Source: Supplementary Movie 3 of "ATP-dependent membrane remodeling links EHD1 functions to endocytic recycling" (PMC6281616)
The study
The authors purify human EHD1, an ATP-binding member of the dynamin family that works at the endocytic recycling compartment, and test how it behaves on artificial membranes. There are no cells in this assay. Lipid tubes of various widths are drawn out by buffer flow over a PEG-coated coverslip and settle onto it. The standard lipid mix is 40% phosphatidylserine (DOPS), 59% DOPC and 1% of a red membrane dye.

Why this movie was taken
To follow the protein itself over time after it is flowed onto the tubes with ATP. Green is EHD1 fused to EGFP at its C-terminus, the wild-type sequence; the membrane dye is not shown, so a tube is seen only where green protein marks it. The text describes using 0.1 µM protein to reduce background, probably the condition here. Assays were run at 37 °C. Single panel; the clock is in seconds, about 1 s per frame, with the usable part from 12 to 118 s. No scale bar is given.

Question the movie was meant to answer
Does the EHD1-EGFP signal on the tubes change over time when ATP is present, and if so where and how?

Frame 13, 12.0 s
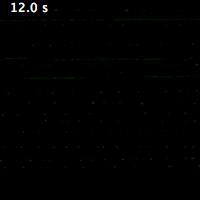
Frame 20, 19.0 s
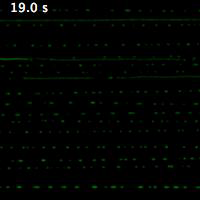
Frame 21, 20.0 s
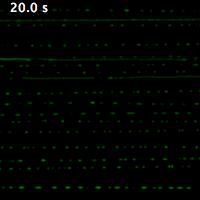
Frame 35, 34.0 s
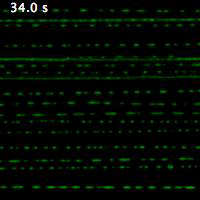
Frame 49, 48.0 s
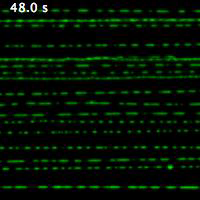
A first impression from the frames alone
Separate EHD1 foci approach each other, some pairs from both sides, and fuse. Seen: neighbouring EHD1-EGFP foci close their gaps between about 20 and 39 s, and in some pairs both partners move inward while other foci on the same tube stay put. Whole-tube drift cannot do that. The background does not explain an attraction acting across visibly dark tube. Inference: each coat may deform the tube (bulging, or squeezing the membrane between coats), so two coats lower the membrane energy by meeting. A mobile cap of oligomer that gains dimers on the facing side and loses them on the far side would look similar.

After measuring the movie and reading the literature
EHD1 patches wander, meet and join, apparently by chance
On lipid tubes given ATP, small patches of the protein EHD1 wander and some join when they meet, at rates that chance meetings can explain without the long-range pull that was proposed.

The cause of the motion cannot be settled here: the movie has no bleached marks, no membrane channel and no nucleotide comparison. What can be settled is whether foci move and join, and whether they need to attract one another.

They do move and join. Kymographs show EHD1-EGFP foci wandering several pixels and running together, on the named tubes and elsewhere. A tracker flagged 35 candidate merges on 11 tubes, mostly from 20 to 40 s. In 20 of 35 two foci never reappear in the frames checked; in 7 they do, so those are tracking losses or splits. Immobile foci that merely grow would give about 13 flags, but no inward-moving partners. Local intensity share changed by under 15% in 28 of 35, as expected if bodies join; 7 changed more. Stage motion is small, but some tubes drift as a whole.

The proposed pull fails the first reader's own test. Pairs do not speed up as the gap closes; resolved pairs 5-10 px apart open slightly on average, partly because closing pairs vanish from the count. Independent wandering foci that grow and stick on contact, passed through the same tracker with one fitted mobility factor, give 31-33 +/- 4 flags against 35 and 15-16% two-sided approaches against 16%. A pull of 0.1 px/s would make 7-10 px gaps close at values outside the tube-bootstrap intervals of the data. A pull of half that is not cleanly excluded, nor is one acting below the 5-px optical limit. The simple model is not perfect: 6-7 px gaps open more than it predicts, opposite to attraction.

Fig. 6c, credited to this movie, already plots converging foci, with arrowheads only on nucleation. The text read describes nucleation and growth at 27 nm/s and not mobility or joining; the supplements and searched review passages do not add it. Evidence against generality: foci assembled with ATP-gamma-S hold position over 50 min after ATP addition in Fig. 4d, and bulges in Movie 1 look nearly static.

Drp1 puncta on mitochondria are known to move and merge, so this is a purified-protein EHD1 example of a known kind. Joining contributes to early lengthening but is not the main route to coverage, which rises from 16% to 78% while segments fall only from 175 to 161.

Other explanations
1. Long-range membrane-mediated pull: about 5%. Against: no net closing in any resolved gap bin below 10 px; 0.1 px/s at 7-10 px is excluded. Not excluded: a pull of about 0.05 px/s or less, or one acting only below about 5 px.

2. Growing edges filling fixed gaps: under 5% as sole cause of the early joins, since immobile growing foci give 13 +/- 2 candidates and no movers. It does account for some flagged events and for most later coverage: covered fraction 0.16 to 0.78 while segments fall only 175 to 161.

3. Subunits added on one side and lost on the other (treadmilling): about 10%; untested, needs bleach marks.

4. Membrane flow or tube sliding: a contributor on rows 66, 104 and 168, about 8% as the main cause; neighbour steps are weakly correlated (r about 0.2-0.3 in most bins).

5. Compression or stage artefact: under 2%; smooth multi-frame paths, small registration shifts, similar paths in Fig. 6c.

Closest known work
PMC4755738 (opened, passages) is nearest outside the source: Drp1, another dynamin-family protein, forms puncta on mitochondria that move and frequently merge into larger oligomers. Same: mobile oligomers growing by merging. Different: cells, reversible merging, some directional motion. What is left as new: the same behaviour for purified EHD1 on bare tubes, and a count against chance.

PMC6281616 (source, opened): Fig. 6c plots the motion and joining; text attributes lengthening to self-assembly.

PMC5020653 (opened, passages): measured attraction between membrane-wrapped colloids; the type of force proposed here, not seen in this movie at resolved gaps.

PMC13364638 (abstract only): DRP1 oligomers diffuse along mitochondria. PMC4634128 (abstract only): IRSp53 phase separates along tubes.

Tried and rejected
Speed rising as the gap closes: not seen. Brighter foci less mobile within a tube: no (Spearman 0.05, p = 0.54, n = 182). Matching Fig. 6c to a tube for scale: correlations 0.61-0.65 on different rows at different scales, not trusted. First null about 30% too mobile, replaced. Treating all 35 flags as true merges: rejected, since growth alone yields 13 and 7 re-resolve. Pull of 0.05 px/s: not cleanly rejected. Membrane movies: Movie 1 near-static, Movie 7 too noisy.

